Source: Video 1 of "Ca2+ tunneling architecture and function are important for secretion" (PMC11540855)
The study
The authors map where calcium-handling proteins sit relative to STIM1, the calcium sensor of the endoplasmic reticulum (ER), when ER calcium stores are full or emptied. They also build a tool to test calcium tunneling, in which calcium entering the cell is taken up by the ER and released elsewhere.

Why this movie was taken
It follows STIM1 together with MAPPER, an artificial marker of contact sites between the ER and plasma membrane (PM). One HEK293 cell overexpresses MAPPER-GFP (green) and mCherry-STIM1 (red); yellow means overlapping signals. Imaging is by TIRF microscopy, which shows only fluorescence close to the coverslip-side membrane. Thapsigargin, a blocker of the ER calcium pump SERCA, is used to deplete the stores; the moment of addition is not stated. Single merged panel, 1.2 frames per second, 10 min in total; no printed clock or scale bar. About half of the file's frames are duplicates.

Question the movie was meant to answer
How are STIM1 and MAPPER arranged relative to each other near the PM, and does this change over time with store depletion?

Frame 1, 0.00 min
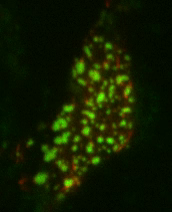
In this HEK293 cell, the ER reaches the plasma membrane at contact sites, where calcium entry is controlled. STIM1 spans the ER membrane and senses calcium in the lumen. With stores full, it is known to stay largely inactive and move through the ER, often tracking along microtubules. When luminal calcium falls, STIM1 oligomerizes, extends its polybasic tail to plasma membrane phosphoinositides, and traps and opens Orai1 channels. SERCA then pumps the entering calcium back into the ER. Thapsigargin blocks that pump, so the stores drain through leak, testing where activated STIM1 settles relative to contacts already present. MAPPER marks these contacts because it is anchored in the ER and binds plasma membrane lipids without sensing calcium.

At this point the contacts are in place and STIM1 is spread thinly through the cortical ER, including the ER at the contacts, without having gathered into puncta. MAPPER fills many discrete patches across the cell's footprint, some large and probably expanded by overexpression. STIM1 is weak, but its dim signal largely follows the MAPPER pattern (fine-scale correlation about 0.8) and is about as strong in the middle of large patches as at their edges. A fainter haze and short strands lie between the patches and along the cell margin. Some MAPPER-GFP signal may leak into the STIM1 channel and exaggerate this overlap. The even, low STIM1 fits largely full stores, although the time of thapsigargin addition is unknown.

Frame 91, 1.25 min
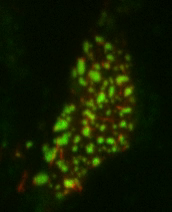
STIM1 is still behaving like a resting sensor: a dim pool stays spread through the cortical ER, contacts included, while brighter strands travel through it. The strands appear, lengthen and fade within tens of seconds. The one along the cell margin disperses early. Another extends beside and over the edge of a large MAPPER patch on the lower left flank from about 0.6 min and is still there, split and weaker, at 1.25 min. A straight strand crosses mid-cell at about 1.04 min and is already fainter at 1.25 min. STIM1 is known to gather at growing microtubule tips through EB proteins and to promote extension of ER tubules (PMC7090928), so these linear tracks probably reflect that, although ER moving in and out of the TIRF layer could contribute.

The MAPPER contacts hold their places, with only modest reshaping, which suggests stable ER–PM tethering while STIM1 moves around them. Overlap shifts locally as strands pass, but total STIM1 near the membrane rises by only about 3% and its overall match to the MAPPER pattern does not change, so nothing yet indicates that store depletion has trapped it.

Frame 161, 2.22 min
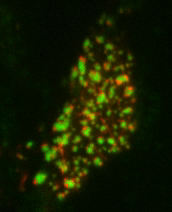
STIM1 is switching from travelling to accumulating at ER–PM contacts, the first sign here that the stores are emptying. Until about 1.74 min it still forms shifting strands. The rise begins at about 1.7–1.9 min over most of the cell body and about 2.1 min at the upper tip. STIM1 brightens chiefly at the borders of MAPPER patches, and by 2.22 min many contacts carry STIM1 caps or partial rims. Some strands are themselves bright until 2.06 min, so the two states overlap, but by 2.22 min much of the signal is in puncta. A rise across the whole footprint within tens of seconds fits a fall in luminal calcium, probably from thapsigargin, with STIM1 oligomerizing and being caught by plasma membrane lipids.

The MAPPER patches stay largely in place, so STIM1 is mostly joining existing contacts. It gathers at their edges, where it has gained about a third, while the centres of large patches have gained little. As a result STIM1 and MAPPER, which shared one pattern before, begin to diverge as soon as recruitment starts. Densely packed MAPPER may crowd STIM1 out, or STIM1 may be trapped first where it diffuses in from the surrounding ER.

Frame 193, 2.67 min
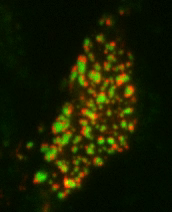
STIM1 keeps concentrating at ER–PM contacts as its mobile pool shrinks, consistent with stores still draining and more oligomers being caught by plasma membrane lipids. Caps already present at 2.22 min brighten and thicken gradually, notably on patches along both flanks and at mid-cell, and small STIM1-rich puncta stand out near the lower right margin by about 2.6 min. Short strands still cross mid-cell until about 2.6 min but are faint by 2.67 min, and the curved strand outside the lower left margin also fades. STIM1 is therefore probably being drawn from the surrounding ER.

The large MAPPER patches barely move. STIM1 builds up mainly at their edges and just outside them, to nearly twice the resting level, while in their centres it rises only slightly, some of which may be blur from the rims. The caps face different directions on different patches, so a simple offset between channels cannot explain them. Other work in HEK-293T cells found long MAPPER in clusters beside STIM1–Orai1 clusters, whereas longer SNARE-based tethers colocalized with STIM1 (PMC8995094), so the kind of tether, as well as its crowding, may decide whether STIM1 can enter. Orai1 is probably being recruited to these STIM1 zones, but it is unlabelled.

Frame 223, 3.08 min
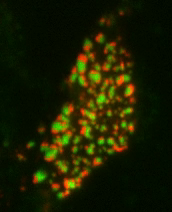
STIM1 and MAPPER are now sorting into neighbouring domains within the same contact zones, while STIM1 accumulation nears its maximum. A contact near the upper tip changes from mixed signal at 2.67 min to a STIM1 cap beside MAPPER by about 2.94 min. The large contact on the upper right flank splits progressively into a STIM1-rich part and a MAPPER-rich part. STIM1 caps on the left flank also thicken, while the MAPPER cores stay in place.

STIM1 is now leaving those cores: its signal in the centres of large patches falls back to about the resting level by 3.08 min while the edges stay near twice that level. Slow inward diffusion would do the opposite, so active segregation is more likely. Oligomerized STIM1, possibly held together by Orai1, probably forms its own dense lattice that excludes MAPPER, and competition for plasma membrane lipids could contribute.

At the lower right margin, separate STIM1 puncta join into a short band from about 2.8 min, suggesting that STIM1 is extending contact area beyond MAPPER. A brief STIM1 streak near the right flank at 2.88–2.94 min gives way to puncta by 3.08 min, so some STIM1 remains mobile.

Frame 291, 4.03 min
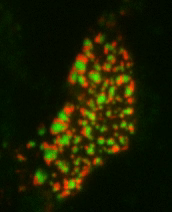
STIM1 recruitment levels off by about 3.2 min, and from then on the system mainly redistributes STIM1 and MAPPER within existing contacts. STIM1 in the centres of large MAPPER patches falls below its resting level by about 4 min while the total near the membrane holds steady, so the proteins are separating further without more STIM1 arriving. On the upper left flank, STIM1 fills in along the outer edge of the MAPPER patches from about 3.4 min and forms a nearly continuous border by 3.7–3.9 min. On the mid-left flank, a STIM1 domain expands while the neighbouring MAPPER condenses into a compact core, leaving alternating domains. STIM1 also grows along the upper right margin from about 3.56 min. This fits lateral growth of STIM1 clusters that exclude MAPPER, probably as they bind plasma membrane lipid and Orai1. Many small interior contacts still look mixed, perhaps because their domains are too small to resolve.

The contacts are not rigid: MAPPER appears at a previously STIM1-dominated spot off the left flank by 3.71 min, and the lower right STIM1 band partly gathers into a compact cluster, so it was not simply extending. A faint STIM1 strand near mid-cell at 4.03 min suggests a small pool remains outside puncta.

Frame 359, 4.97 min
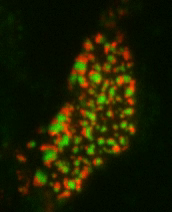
STIM1 recruitment holds at the level reached at about 3.2 min: most contacts keep their positions and their STIM1–MAPPER sorting, with no further rise in STIM1. This fits largely saturated trapping, although one marker cannot show whether the stores are empty.

The domains remain fluid locally. At the top of the left flank, a mixed contact loses MAPPER by about 4.5 min and becomes STIM1-dominated. On the mid-left flank the opposite occurs: two MAPPER cores join across the STIM1 band between them by 4.8–5.0 min, while STIM1 thickens along their inner side. The outer STIM1 border on the upper left flank also thins, so not every border keeps growing. Sorting therefore looks like a dynamic exclusion in which either protein can gain ground, probably with slow cortical ER remodelling.

STIM1 strands still cross between contacts: one at mid-cell until about 4.5 min, a curved one near the top from 4.2 to 4.65 min, and another later at mid-cell. Some STIM1 thus remains untrapped, perhaps because overexpression exceeds the available binding sites.

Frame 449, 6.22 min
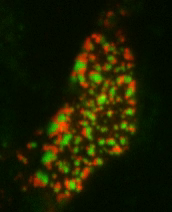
STIM1 recruitment has plateaued: with most of it apparently trapped, the contacts keep their positions and sorting, and the remaining changes are local exchanges along STIM1–MAPPER borders. This fits stores that are staying depleted while SERCA is blocked, although neither marker measures calcium.

On the mid-left flank, STIM1 widens on the inner side of the MAPPER cores, and by 6.22 min it partly separates the two that had joined, with the lower core confined to the cell edge. The merger noted earlier was therefore reversible. STIM1 also broadens beside the large lower-left MAPPER patch, while its faint tail below the upper-left patches is lost by about 5.4 min. These opposite changes favour ongoing competition for contact area, probably helped by cortical ER remodelling.

Exclusion is not absolute: a central MAPPER patch shows more overlap at 5.60 min, less by 6.01 min, then more at 6.22 min, perhaps as ER carrying STIM1 passes over it. A thin STIM1 strand nearby at 5.60–5.81 min confirms that a small mobile pool persists.

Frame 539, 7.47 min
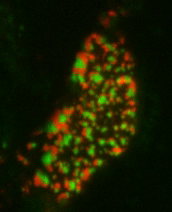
STIM1 stays at its plateau and the contacts keep their sorted layout, which suggests that STIM1 stays active while individual borders are still being renegotiated. On the upper left flank, the STIM1 band between two MAPPER domains becomes broader and more continuous by about 7.06 min. On the mid-left flank, STIM1 also spreads along the outer side of the upper MAPPER core as the lower core shrinks. STIM1 is not gaining everywhere, because its cluster on the upper right margin thins.

The clearest exception to exclusion is the contact on the upper right flank. STIM1 and MAPPER sit side by side there until about 6.85 min, then overlap more from 7.06 min and are still partly mixed at 7.47 min. The two proteins may be interleaving below TIRF resolution, or ER sheets carrying each may be overlapping. The central MAPPER patch, by contrast, loses its overlap by 6.43 min and mostly stays MAPPER-dominated, so its earlier mixing was transient.

A faint STIM1 strand near the top at 7.47 min suggests that some STIM1 remains mobile.

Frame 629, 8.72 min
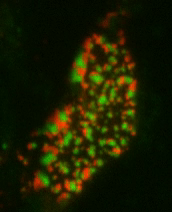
STIM1 remains trapped at its plateau, but the contacts are still sorting, and partly mixed ones are separating again. On the upper right flank, the contact that had become mixed at about 7.06 min resolves progressively from about 7.9 min into a STIM1 domain beside a MAPPER domain. Its mixing was therefore temporary, arguing against stable interleaving. A smaller, mixed contact lower on the right flank also becomes MAPPER-dominated, with STIM1 at its side. Segregation seems to be the favoured state, probably because STIM1 clusters and MAPPER pack into incompatible arrays.

MAPPER can also regain ground. On the upper left flank, the STIM1 band separating two MAPPER domains holds until about 8.1 min, then shrinks toward the cell interior. The lower MAPPER domain fills out, and by 8.72 min the two nearly meet along the cell edge. STIM1 also thins at the lower right cluster. With no general loss of STIM1 puncta, these retreats look like local border remodelling rather than store refilling.

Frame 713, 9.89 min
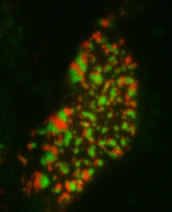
Most STIM1 is still trapped, so the stores have probably stayed depleted while domain borders keep shifting, but its hold is not perfectly steady. Between about 9.4 and 9.75 min total STIM1 near the membrane dips by about 6%, well beyond its earlier fluctuations. The loss is greatest at the upper tip and small at mid-cell, while overall MAPPER signal hardly changes, so the cell as a whole has not left the TIRF layer. STIM1 strands near mid-cell brighten and change course from about 9.4–9.5 min, some passing along MAPPER patches. A little STIM1 may thus have become mobile or moved deeper with its ER. The puncta persist, so this is far from the release expected if stores refilled.

On the upper left flank, MAPPER's recent gain is reversed: STIM1 pushes outward between the two MAPPER domains from about 8.9 min and reaches the cell edge by 9.3 min. The upper MAPPER domain meanwhile extends inward as the STIM1 strip beside it thins. The two proteins thus exchange territory within one contact, favouring mutual exclusion over one-way displacement. STIM1 also consolidates between the mid-left MAPPER cores.

Mixing remains brief: a right-flank contact overlaps strongly at 9.31–9.50 min, then largely separates by 9.89 min. Over the movie, STIM1 goes from a dim pool sharing the MAPPER pattern, with moving strands, to stable accumulation beside MAPPER in the same contact zones.

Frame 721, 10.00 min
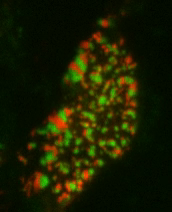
STIM1 holds steady at the contacts through these last few seconds, with no further loss after its small recent dip. Nearly all contacts keep both their positions and their STIM1–MAPPER sorting, so there is no sign of STIM1 release that would suggest refilling stores.

The one clear local change is on the upper left flank. The lower MAPPER domain extends outward at the cell edge, and a small STIM1 patch, barely detectable at first, becomes distinct at its outer side by 9.99 min. The neighbouring domains also shift slightly outward. Because both proteins appear together beyond the old border, the cell margin is probably spreading or settling onto the coverslip and bringing cortical ER into the TIRF layer, rather than one protein displacing the other. Even here, STIM1 and MAPPER lie mostly side by side.

A short, faint STIM1 strand appears between contacts near the right flank at 9.99 min, consistent with the small mobile pool persisting to the end.

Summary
STIM1 senses ER calcium; when stores fall, it is known to oligomerize, bind plasma membrane lipids and open Orai1. MAPPER tethers the ER to that membrane without sensing calcium, so it marks contacts throughout. At 0.00 min MAPPER patches already fill the HEK293 cell's footprint. STIM1 is weak: a dim pool follows the MAPPER pattern and, until about 1.7 min, moving strands typical of a resting sensor cross the cell. From about 1.8 min STIM1 gathers at contacts across the cell, probably because thapsigargin lets the stores drain. By 2.67 min caps flank many stable MAPPER patches; recruitment levels off by about 3.2 min, and STIM1 leaves the centres of large patches between about 2.9 and 4 min. From then to 10.00 min most STIM1 stays trapped, consistent with stores that cannot refill, while the two proteins exchange territory locally and a small mobile STIM1 pool persists. Calcium, Orai1 and SERCA activity were not measured.

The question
This movie answers the spatial question clearly for large contacts, but only partly for small ones and for cause. Overlap is greatest before recruitment: the fine patterns of STIM1 and MAPPER correlate at about 0.8, falling to 0.4 by 3.1 min and about 0.25 by 9 min. Some MAPPER signal leaking into the STIM1 channel may inflate the first value, but constant leakage cannot produce the fall. During recruitment (2.22–2.67 min) STIM1 joins existing contact zones, mainly at their edges. At 4.97, 7.47 and 10.00 min the proteins occupy adjacent, largely separate domains, so they share contact zones more than they colocalize. Later overlap is local and often transient, as on the upper right flank at about 7.06–7.9 min. Many small interior contacts look mixed, perhaps below TIRF resolution. Other work also found MAPPER clusters beside STIM1–Orai1 clusters (PMC8995094). Without the addition time, a calcium readout or an untreated control, the link to depletion is inferred.

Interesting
1. STIM1–MAPPER borders are reversible: on the upper left flank STIM1 retreats after 8.1 min, then reaches the cell edge again by 9.3 min. Incompatible packing or lipid competition could explain this. I am confident of the exchange, not its cause. Photobleaching, lower expression and STIM1 lacking its polybasic tail would test it.

2. STIM1 often caps one side of a contact instead of ringing it; beside the large lower-left MAPPER patch it lies mainly on the outer side at 10.00 min. ER entry routes or local Orai1 could set this polarity. Confidence is moderate. Labelling ER, microtubules and Orai1 with super-resolution imaging would test it.

3. STIM1 strands persist after the plateau, including at 9.99 min, and brighten at mid-cell as total STIM1 dips by about 6% between 9.4 and 9.75 min. They could be unsaturated STIM1, excess from overexpression, or ER still carried by microtubules. I am fairly sure they exist, unsure why. Endogenously tagged STIM1, an ER calcium sensor and EB1-binding mutants would separate these.

